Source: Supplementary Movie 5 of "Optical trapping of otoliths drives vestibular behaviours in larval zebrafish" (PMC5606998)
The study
The authors focus an infrared laser (1064 nm optical trap) on the utricular otoliths (ear stones, about 55 µm across) of live zebrafish larvae, to apply force to them while the animal stays still, and film the eyes and tail.

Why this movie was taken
It belongs to the tests of eye behaviour at different trap powers. A 6-day-old nacre mutant larva (Tupfel long fin strain) is held dorsal side up in 2% agarose with its tail freed. The greyscale camera view is of the head from above, eyes towards the top; there is no fluorescent reporter. Pigment spots on the eyes served as tracking landmarks in the study. The movie is in parts with title cards: "LOlat" means the trap is on the lateral (outer) edge of the left otolith. Part 1 is 600 mW, part 2 is 400 mW, part 3 is 200 mW; any further parts are not known here. In the protocol each trap lasts 1 s, with 9 s between trials. Frame interval and scale are not given for this movie.

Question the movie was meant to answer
What, if anything, does each eye do before, during and after the trap, and does this depend on laser power?

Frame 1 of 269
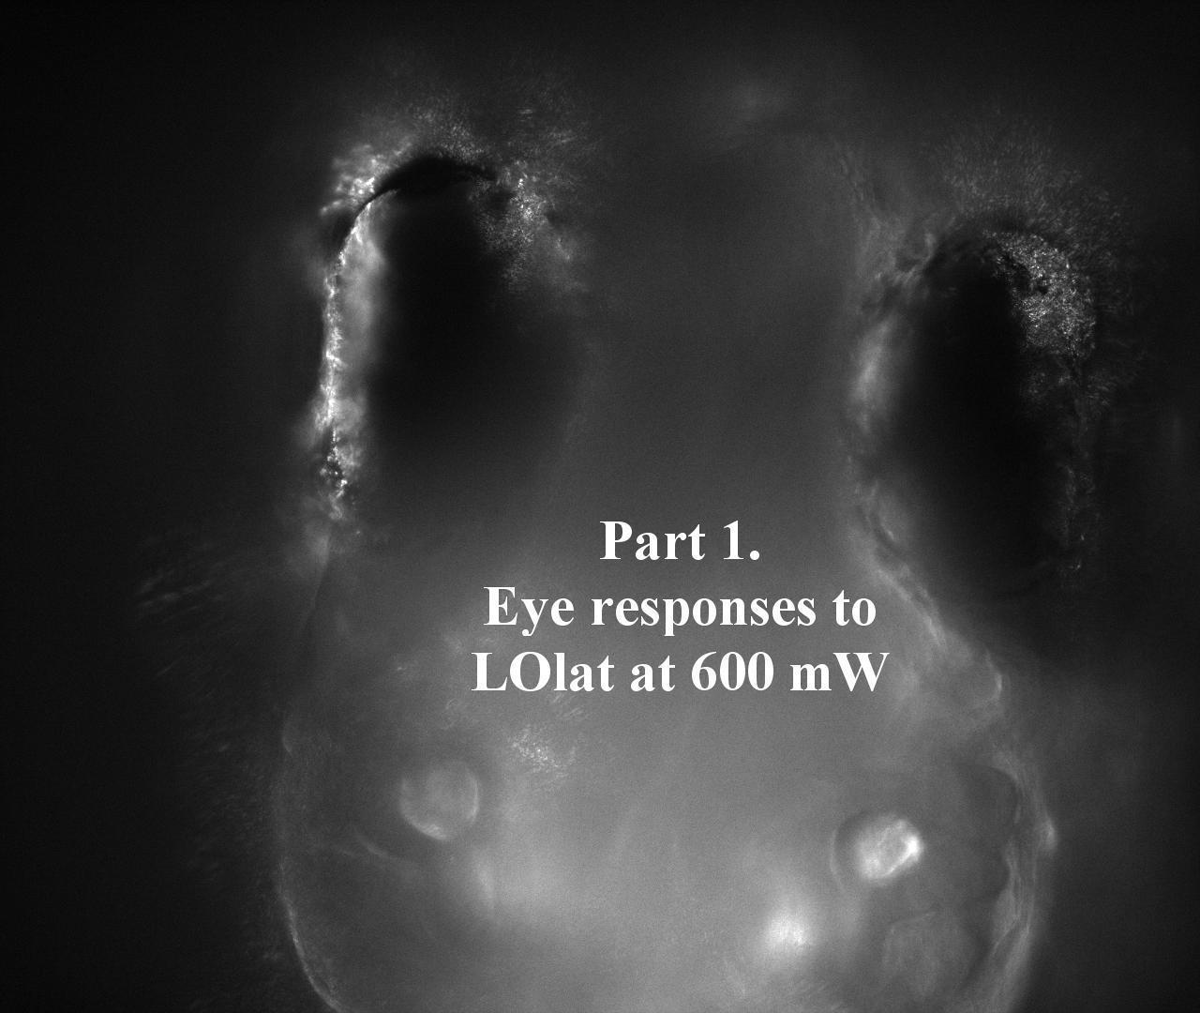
This is the reflex that stabilises gaze by using gravity as its reference. In each ear, the utricular otolith, a dense calcium carbonate stone, rests on hair cells. Normally, tilting or accelerating the head makes the stone lag and shear their bundles, which gates mechanotransduction channels and changes firing in vestibular afferents. Hindbrain vestibular neurons, many with axons that cross the midline, then drive the oculomotor and trochlear motor neurons, so the eye muscles counter-rotate both eyes. At this age in larval zebrafish the utricle does most of this work, as the semicircular canals are still too small to contribute much.

The experiment removes the head movement and keeps the stimulus: light pulling on the left otolith's lateral edge should shear the bundles as tilt would, and lower power should mean less force. Heating is the main alternative cause to keep in mind.

The left and right otoliths sit as rounded bodies in the hindbrain-level ears, behind two eyes made opaque by retinal pigment and edged with reflective iridophores. The eyes look unequal, probably because the head is mounted slightly rolled or turned. This is a pre-trial reference posture; one frame cannot show whether the eyes are at rest, and nothing here indicates that the trap is on.

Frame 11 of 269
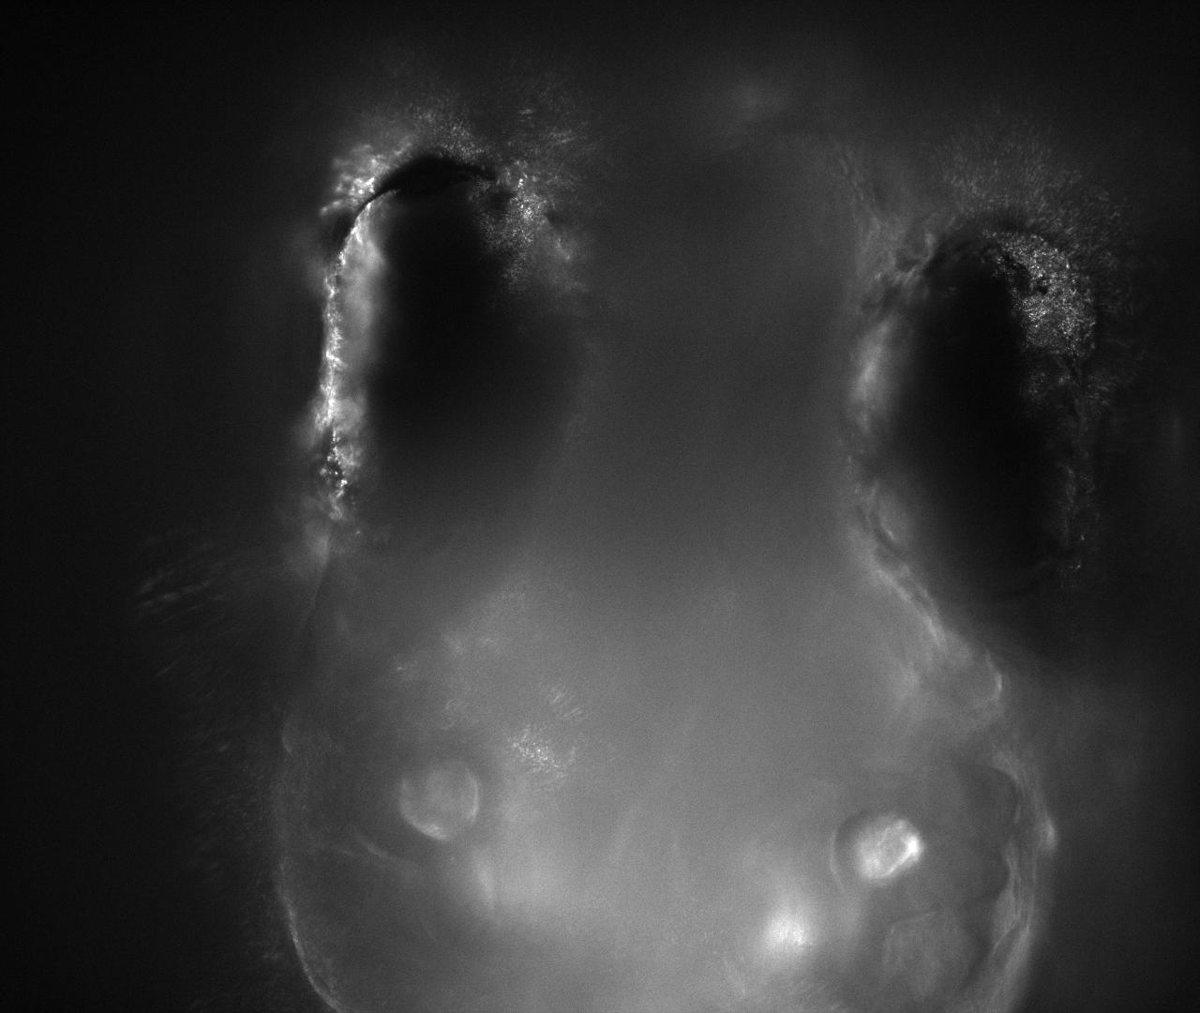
Nothing can be learned yet about how steadily the larva holds its eyes. The iridophore speckle and pigment edge of each eye, and both otoliths, are identical throughout because the title lies over a frozen image and only the title has gone. The stillness is editing, not physiology, so this interval adds a single view of the resting posture and the baseline for part 1 has still to come.

A larva holding still would not have a silent circuit in any case. In vertebrates generally, utricular afferents on both sides fire at rest, and their balanced drive, with steady motor neuron firing, keeps the eye muscles under constant tension. A pull on one otolith would probably act by upsetting that balance. Nothing shows the trap acting yet, so this interval cannot separate force from heating.

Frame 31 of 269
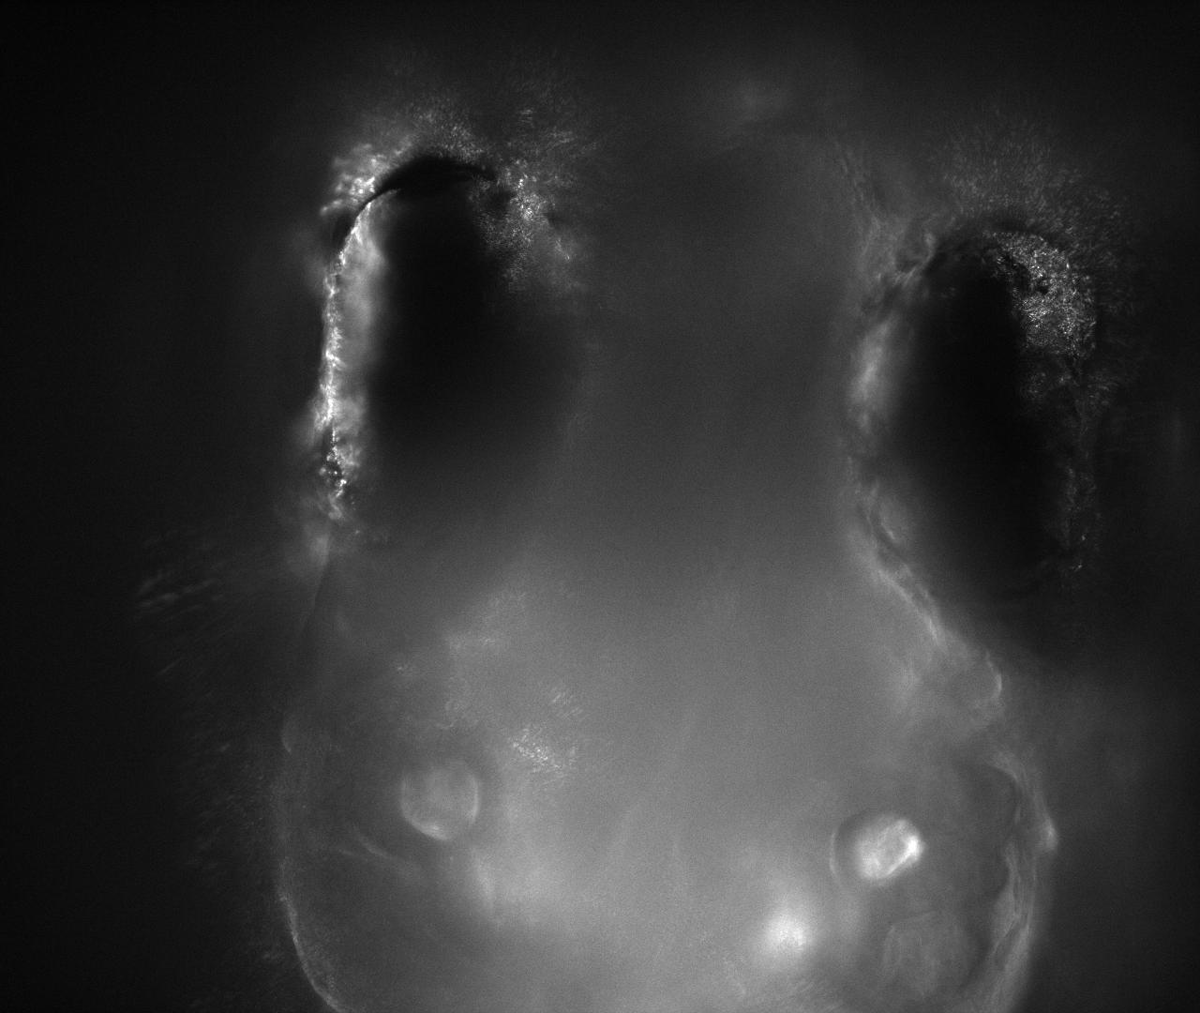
The larva holds its gaze, and no response to the trap is visible. The iridophore speckle and pigment border of each eye keep their places throughout the interval, as do both otoliths and the skin outline, so neither eye rotates and no swimming effort jolts the head. This live stretch is the part 1 baseline. Larval zebrafish also make spontaneous saccades, typically seconds apart. None appears here, so an eye movement later would stand out more clearly, though without a frame interval the quiet period cannot be timed.

The still left otolith does not by itself show that the trap is off. Hair bundles generally respond to submicrometre deflections, so an effective pull might shift the stone too little to see at this magnification. The steady eyes are the better readout, and they suggest that utricular drive to the eye muscles is probably still near its resting balance.

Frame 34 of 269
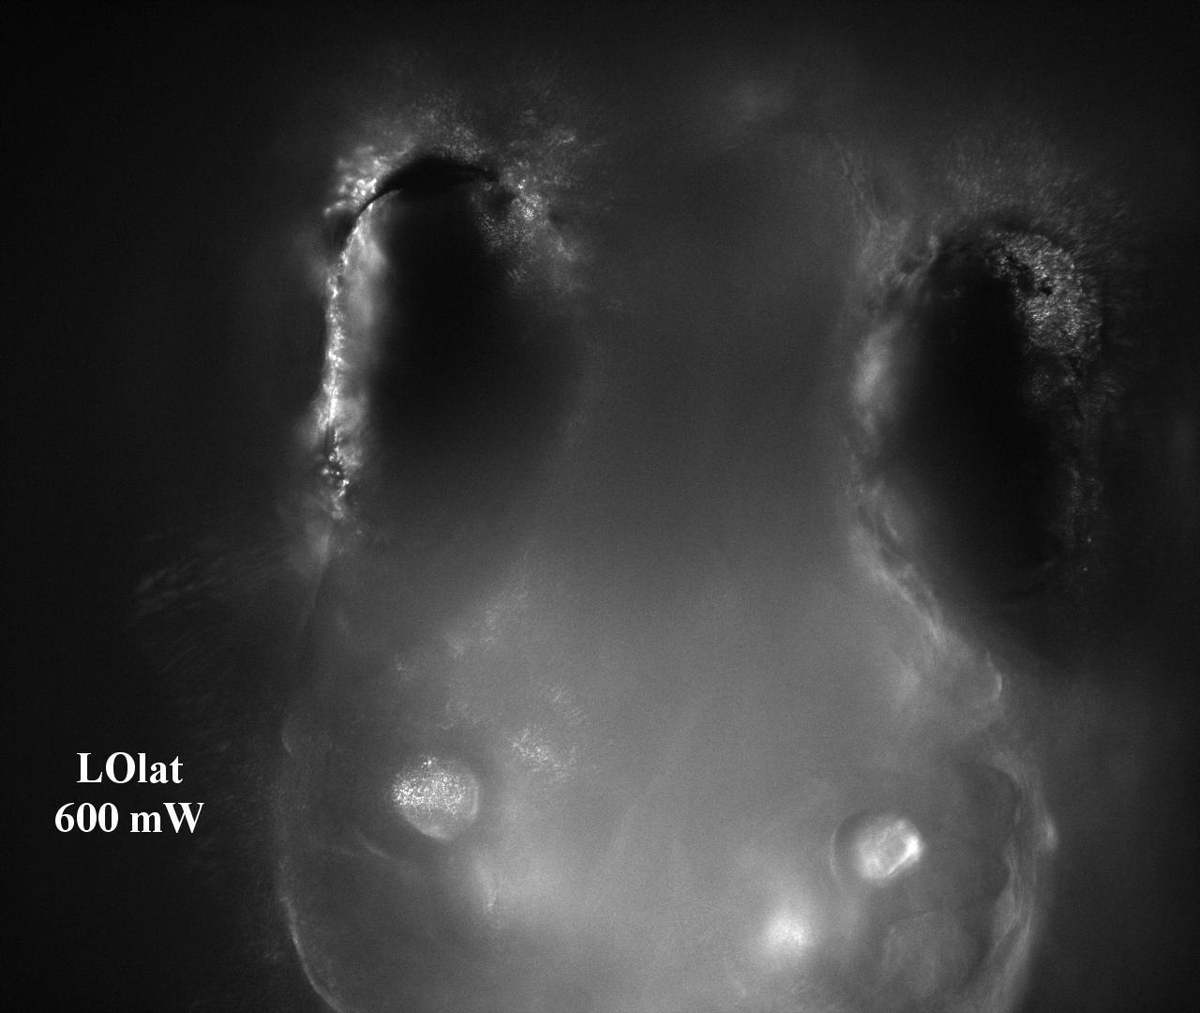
The trap is now acting on the left otolith, and both eyes may just be starting to respond. Infrared light scattering in the crystal makes the left stone sparkle, faintly at first and then strongly, just after the label appears; the right stone does not change. The dark stone earlier was therefore probably untrapped, a better clue than its stillness. The sparkle is laser light, so it measures neither the stone's displacement nor hair-cell activity.

By the latest frame, the iridophore speckle and pigment edge of both eyes have shifted very slightly toward the larva's right, while the right otolith and skin stay put. That makes a head jerk unlikely, but a shift this small needs to continue before it counts.

If it does, the left eye's top would be turning inward and the right eye's outward, the counter-roll expected for left-ear-down tilt. One utricle could then probably drive both eyes through midline-crossing vestibular neurons. Heating remains possible.

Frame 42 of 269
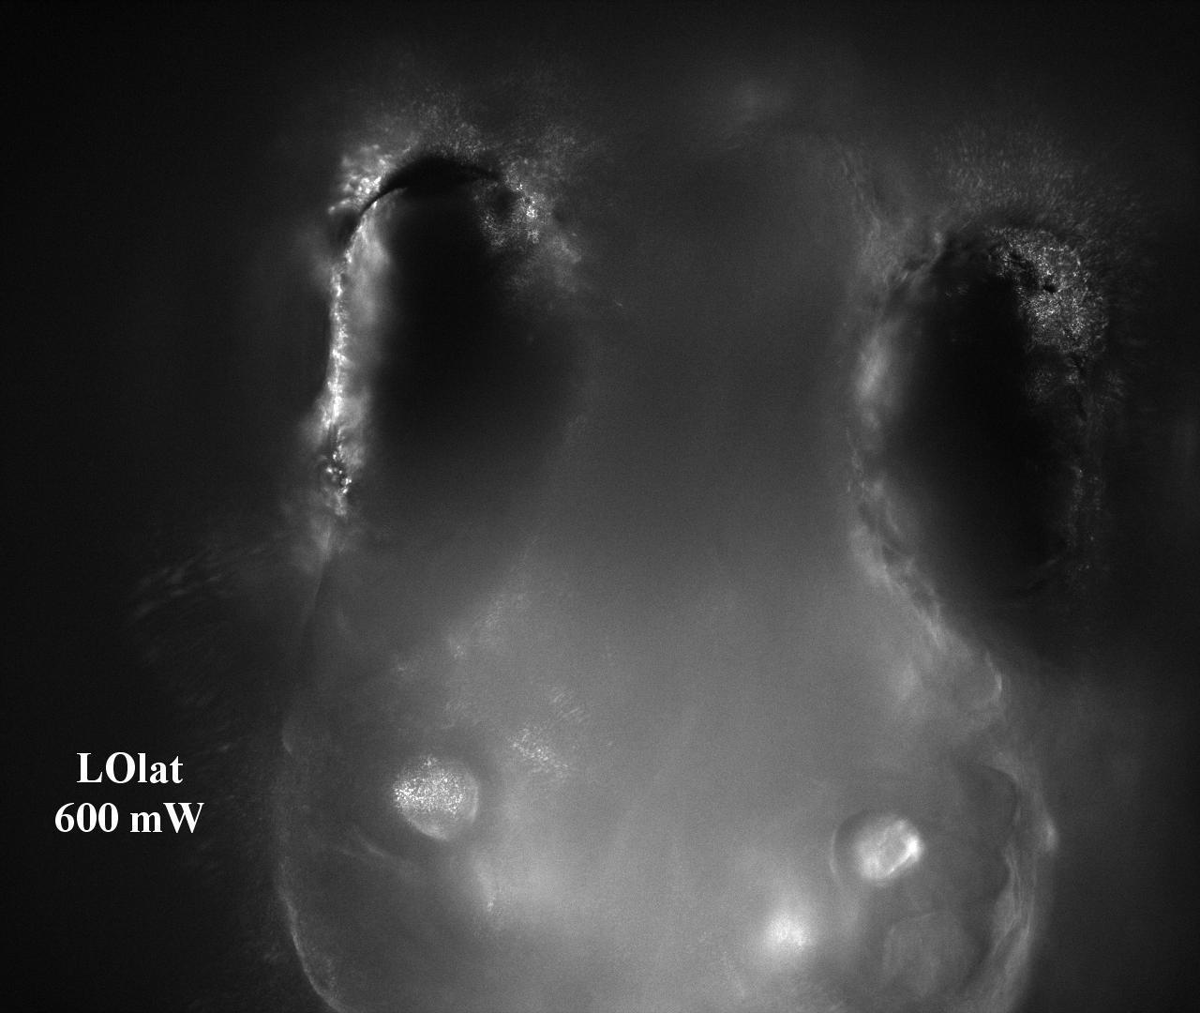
Both eyes have counter-rolled and are holding the new posture while the trap stays on. This supports the tentative shift in the last note. The left eye's outer iridophore edge moves inward and new speckle turns into view on its inner side. The right eye's speckle patch moves outward, while the skin and right otolith stay put, so the eyes are rotating within a still head. Most of the movement occurs within the first few frames, followed by a near plateau.

A rise and hold fits sustained utricular drive simulating left-ear-down tilt. In zebrafish, utricle-driven hindbrain neurons project across the midline to motor neurons that raise one eye and lower the other. Here that would probably mean superior rectus and oblique contraction in the left eye, and inferior rectus and oblique in the right.

The left otolith still sparkles, so recovery is untested. The plateau gives no hint of slowly accumulating heat, but fast local heating remains possible.

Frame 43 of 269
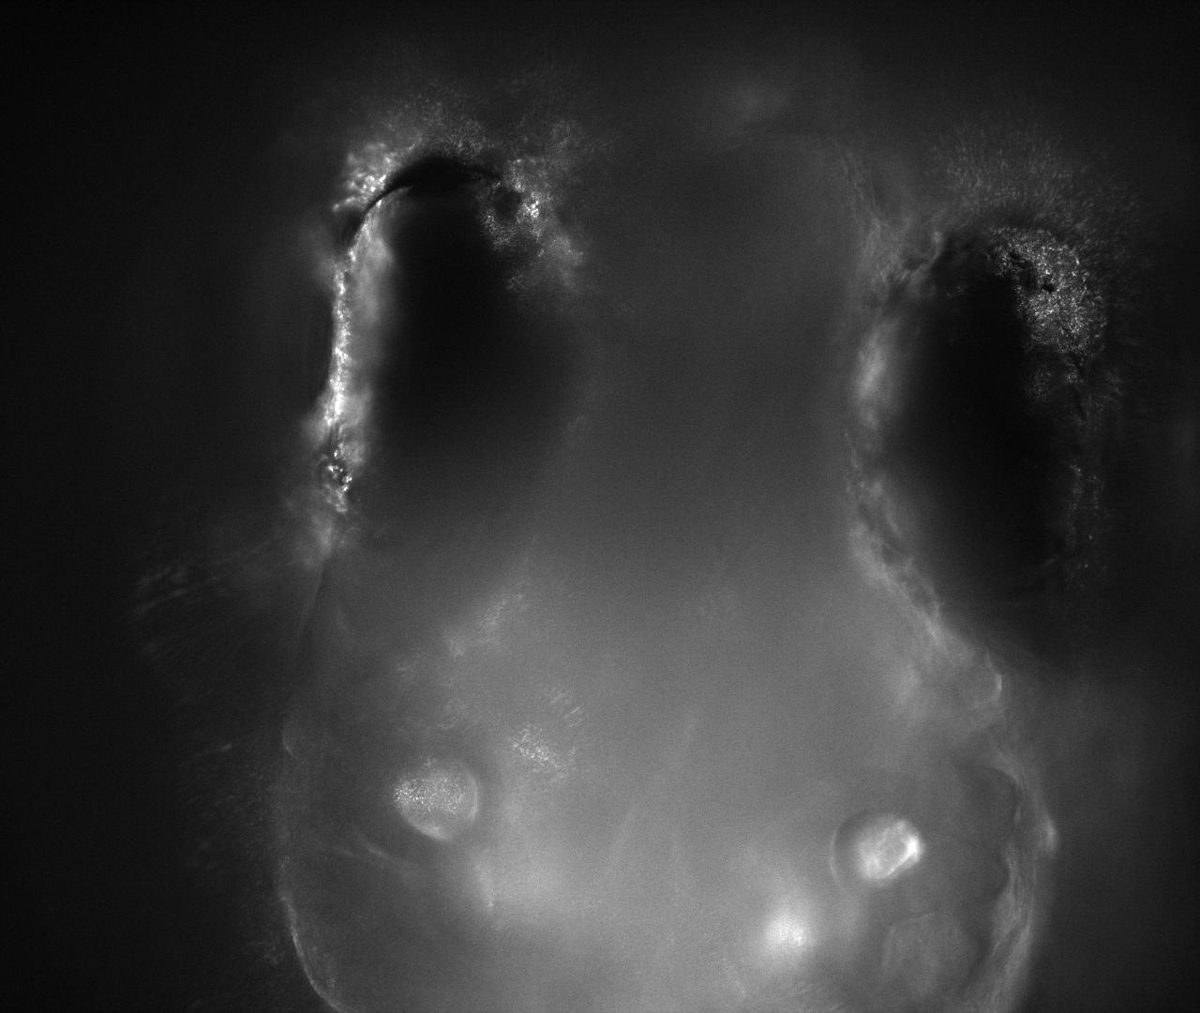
The trap is probably switching off, with both eyes still counter-rolled, but their posture has changed abruptly since the last frame. The left otolith's laser sparkle is clearly weaker as the label disappears, mirroring its faint appearance at onset, so the light probably ended partway through this exposure. In the same step the left eye's outer iridophore edge jumps further inward and toward the snout, its largest single-frame move since the response began, and the right eye's patch steps slightly back inward.

Both steps are too sudden for a response to light that is only now going off, because the bundles must recoil, afferent firing must fall, and the signal must cross vestibular and motor neurons before the eye muscles relax. The otoliths and skin also shift minutely in the same step. The likeliest explanation is that part of the trap has been cut from the movie here, so the jump sums slower movement we do not see. A real saccade is possible but less likely, since the two eyes move in opposite directions. Either way, the plateau was not followed to its end, and whether the posture outlasts the force is still untested.

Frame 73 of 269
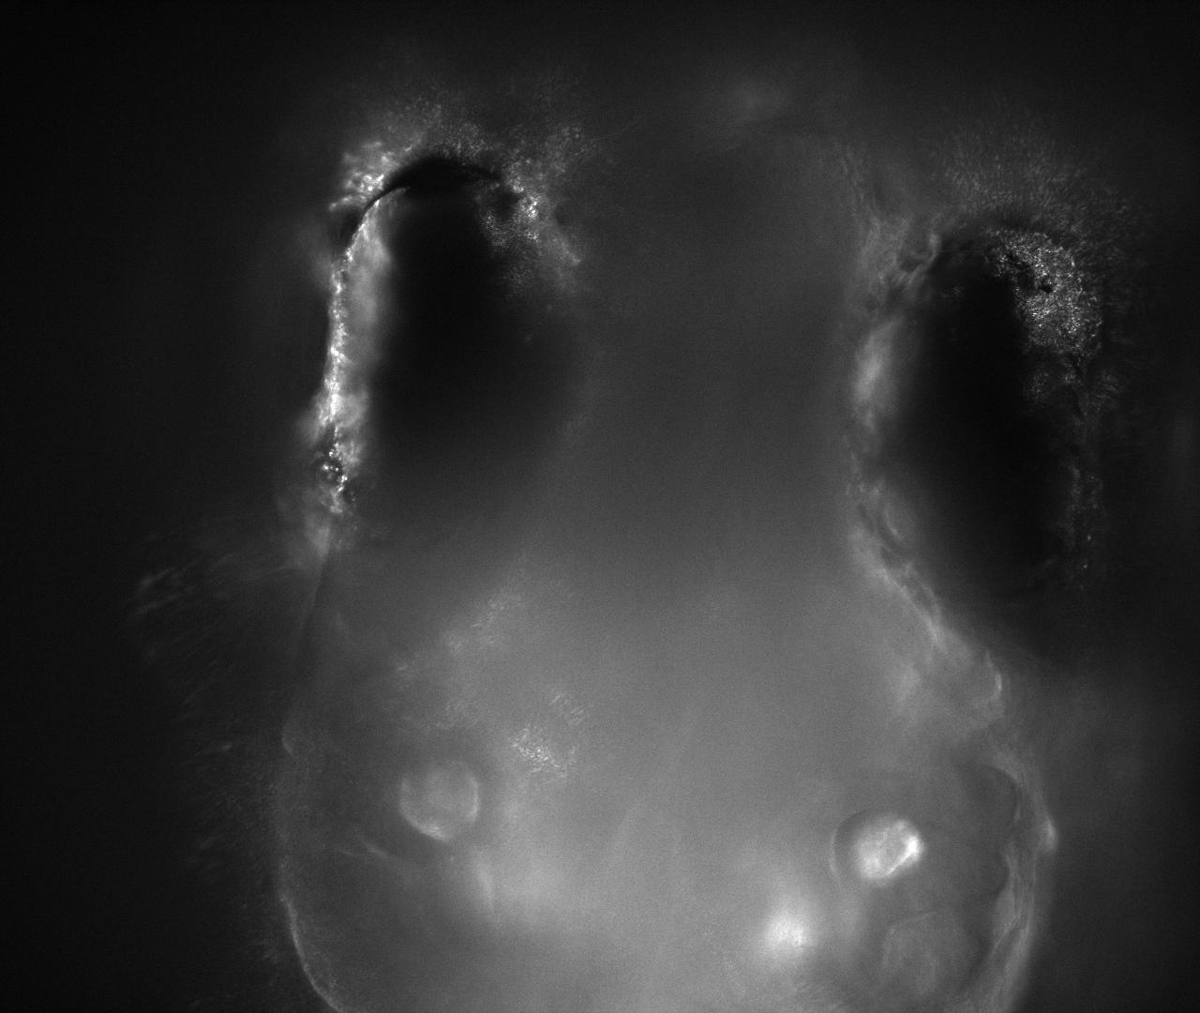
With the trap off, both eyes turn back toward their pre-trap posture, so the counter-roll appears to need continued drive from the left utricle, but the return is slow and incomplete. The left otolith has lost its laser sparkle, and the right otolith and skin stay put. The right eye's speckle patch eases inward fastest in the first few frames and then ever more slowly, and by the end it has recovered only about half of its roll. The left eye's outer iridophore edge also moves outward, but its dorsal speckle stays well inward.

The left eye is doing something else as well: its snout end recovers less than its rear end, as if it were slowly turning nasally, by roughly half a degree here. Roll and horizontal gaze are therefore mixed in its recovery.

The eyes had rolled within a few frames, so conduction delay cannot explain thirty frames of incomplete return. Probably the bundles recoil and left and right afferent firing rebalances early, while a leaky gaze-holding integrator or viscoelastic orbital tissue lets the eyes go slowly. Residual heat could also decay slowly, so the time course alone does not exclude it.

